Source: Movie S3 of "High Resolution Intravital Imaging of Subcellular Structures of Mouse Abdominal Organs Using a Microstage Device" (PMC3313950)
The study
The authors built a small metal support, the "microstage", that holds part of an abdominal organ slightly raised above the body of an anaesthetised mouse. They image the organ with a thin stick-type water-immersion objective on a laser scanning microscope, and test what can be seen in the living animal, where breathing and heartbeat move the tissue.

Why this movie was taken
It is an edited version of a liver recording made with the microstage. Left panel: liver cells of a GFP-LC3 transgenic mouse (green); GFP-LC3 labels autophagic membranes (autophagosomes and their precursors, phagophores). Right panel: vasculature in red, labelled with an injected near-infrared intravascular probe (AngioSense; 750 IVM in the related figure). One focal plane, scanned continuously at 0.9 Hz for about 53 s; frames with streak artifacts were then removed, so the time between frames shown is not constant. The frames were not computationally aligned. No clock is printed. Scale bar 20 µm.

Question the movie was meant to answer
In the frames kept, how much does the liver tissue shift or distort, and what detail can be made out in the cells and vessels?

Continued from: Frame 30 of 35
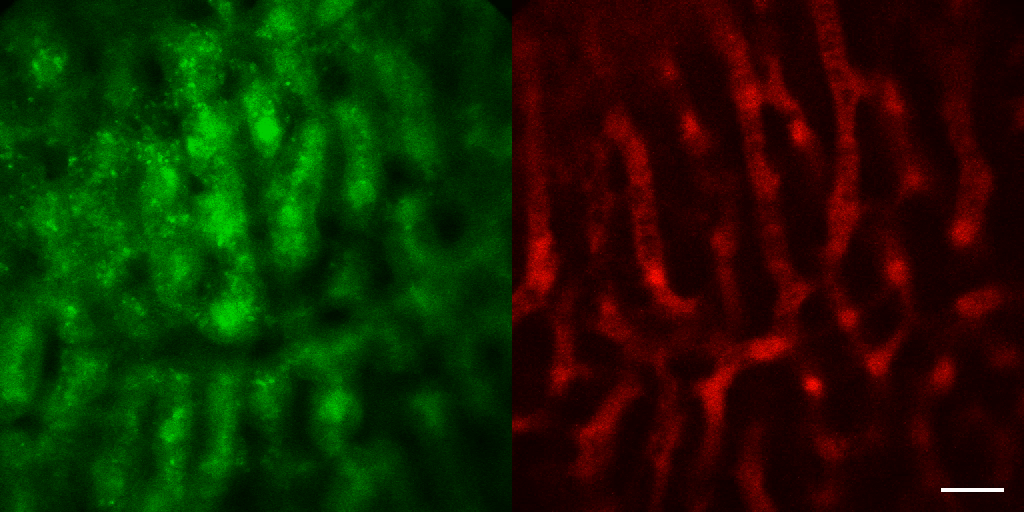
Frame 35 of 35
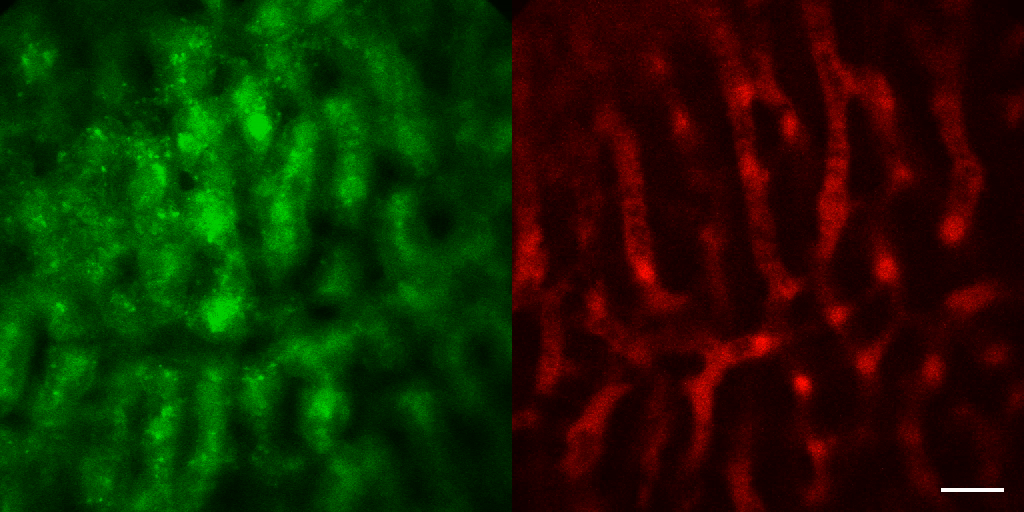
The lobule is jolted once more and recoils. It drifts about 1–2 µm through frame 32; then, after a missing scan that contains a sideways jerk in the unedited companion recording, frame 33 shows the tissue above the transverse channel about 4 µm to the side, roughly 7 µm from where it began, and tissue beyond the channel about 2 µm away. The upper tissue, scanned first, is again caught earlier in the recoil. The lobule swings back through frames 34 and 35, ending about 3–4 µm from frame 30.

The channel's left arm becomes more continuous, while the short sinusoid beside the central one and the central sinusoid's link to the channel dim, as in part at frame 28, favouring depth change or tilt. The upper left-hand sinusoid, however, stays out of view.

In the left-hand sinusoid the red-cell gaps advance only about 1–2 µm over these frames, so its blood is nearly stalled. Elsewhere cells still pass: AngioSense-labelled plasma fills the gap at the right-hand central sinusoid's fork by frame 31. GFP-LC3 puncta travel with their cords, without resolvable turnover. Across the retained scans tissue motion stays within several micrometres, leaving puncta and red-cell-sized gaps readable.

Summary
In the liver, sinusoids carry blood between plates of hepatocytes, which can exchange material with the plasma. Both tissues stayed recognisable through all 35 retained frames of this roughly 53 s recording. A companion movie holds the unedited series, and places almost every retained frame. It shows a sudden sideways jerk about every 4–5 s, probably a slow, deep breath; mice under two common sedations were reported to breathe far faster, about 150–183 per minute (PMC8222234). Every jerk fell in a removed scan. The next retained frame was usually displaced to the same side (frames 4, 7, 11, 15, 20, 23, 26, 33), and the lobule then partly or fully recoiled. It was nearly still during frames 8–10 and 23–25. Shear at frames 4, 11, 20 and 33 is mostly recoil during the 1.1 s scan, because upper tissue is recorded first. Several vessels came and went with the jolts, fitting small tilt or depth changes. The upper left-hand sinusoid instead faded for good, almost gone from frame 21, so a slow change in depth or flow was added.

Gaps in AngioSense-labelled plasma rearranged even while tissue was still, so red cells were probably passing. In most vessels speed and direction could not be read. In the left-hand sinusoid, from frame 21, the red-cell pattern crept away from the transverse channel at about 1 µm/s and nearly stalled by frame 35. GFP-LC3 puncta travelled with their cords, softest at frame 26, fitting defocus; no autophagosome formation or clearance was resolved.

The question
The movie answers the question clearly for the retained frames, but only partly for the living organ. Jolts were mostly 2–5 µm, occasionally about 6 µm. The tissue lay about 6 µm from its start at frame 26, up to about 7 µm above the channel at frame 33, and 2–3 µm at frame 35. Lasting distortion is mild, plus focus change. GFP-LC3 puncta, cord outlines, sinusoids about 7–9 µm wide and red-cell-sized plasma gaps remain readable. More than a quarter of the scans were removed, including every jerk, so this edit understates the motion. In the companion movie, liver without the microstage shows zigzag distortion at about 5 and 10 per second, probably heartbeat, and repeatedly leaves the focal plane. With the microstage line-to-line sideways motion between jerks was about four times smaller and the tissue did not leave view. That is one field each, so it supports a benefit without measuring its variability.

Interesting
1. Hepatocyte cords differ in GFP-LC3 puncta: a spot count is about twice as high in one region above the channel as in most of the rest, in every frame. This could reflect zoned autophagy, which has been proposed for liver (PMC3623826). The pattern is persistent, but depth, expression or autofluorescent granules could contribute. Z-stacks, zonation markers, a lipidation-deficient GFP-LC3 control and lysosomal inhibition would test it.

2. One sinusoid carried a red-cell file that slowed almost to a stop over about 23 s (frames 21–35) while its neighbours kept changing. Local red-cell supply may therefore differ between adjacent sinusoids, affecting oxygen delivery. The creep is well supported; its cause is a guess (uneven perfusion, a partial plug, or pressure from the support). Its direction, away from the channel, does not support a collecting role for that channel. Labelled red cells and fast line scans, with depth tracked, would measure flux.

3. Several bright AngioSense spots stay fixed relative to the tissue. The one just beyond the channel keeps nearly constant brightness from frame 1 to frame 35, unlike spots along flowing vessels, which leans toward probe held in a Kupffer cell. It is partly saturated, though, so a vessel turning through the focal plane is not excluded. F4/80 or CLEC4F labelling, z-stacks and imaging after plasma probe has cleared would decide.

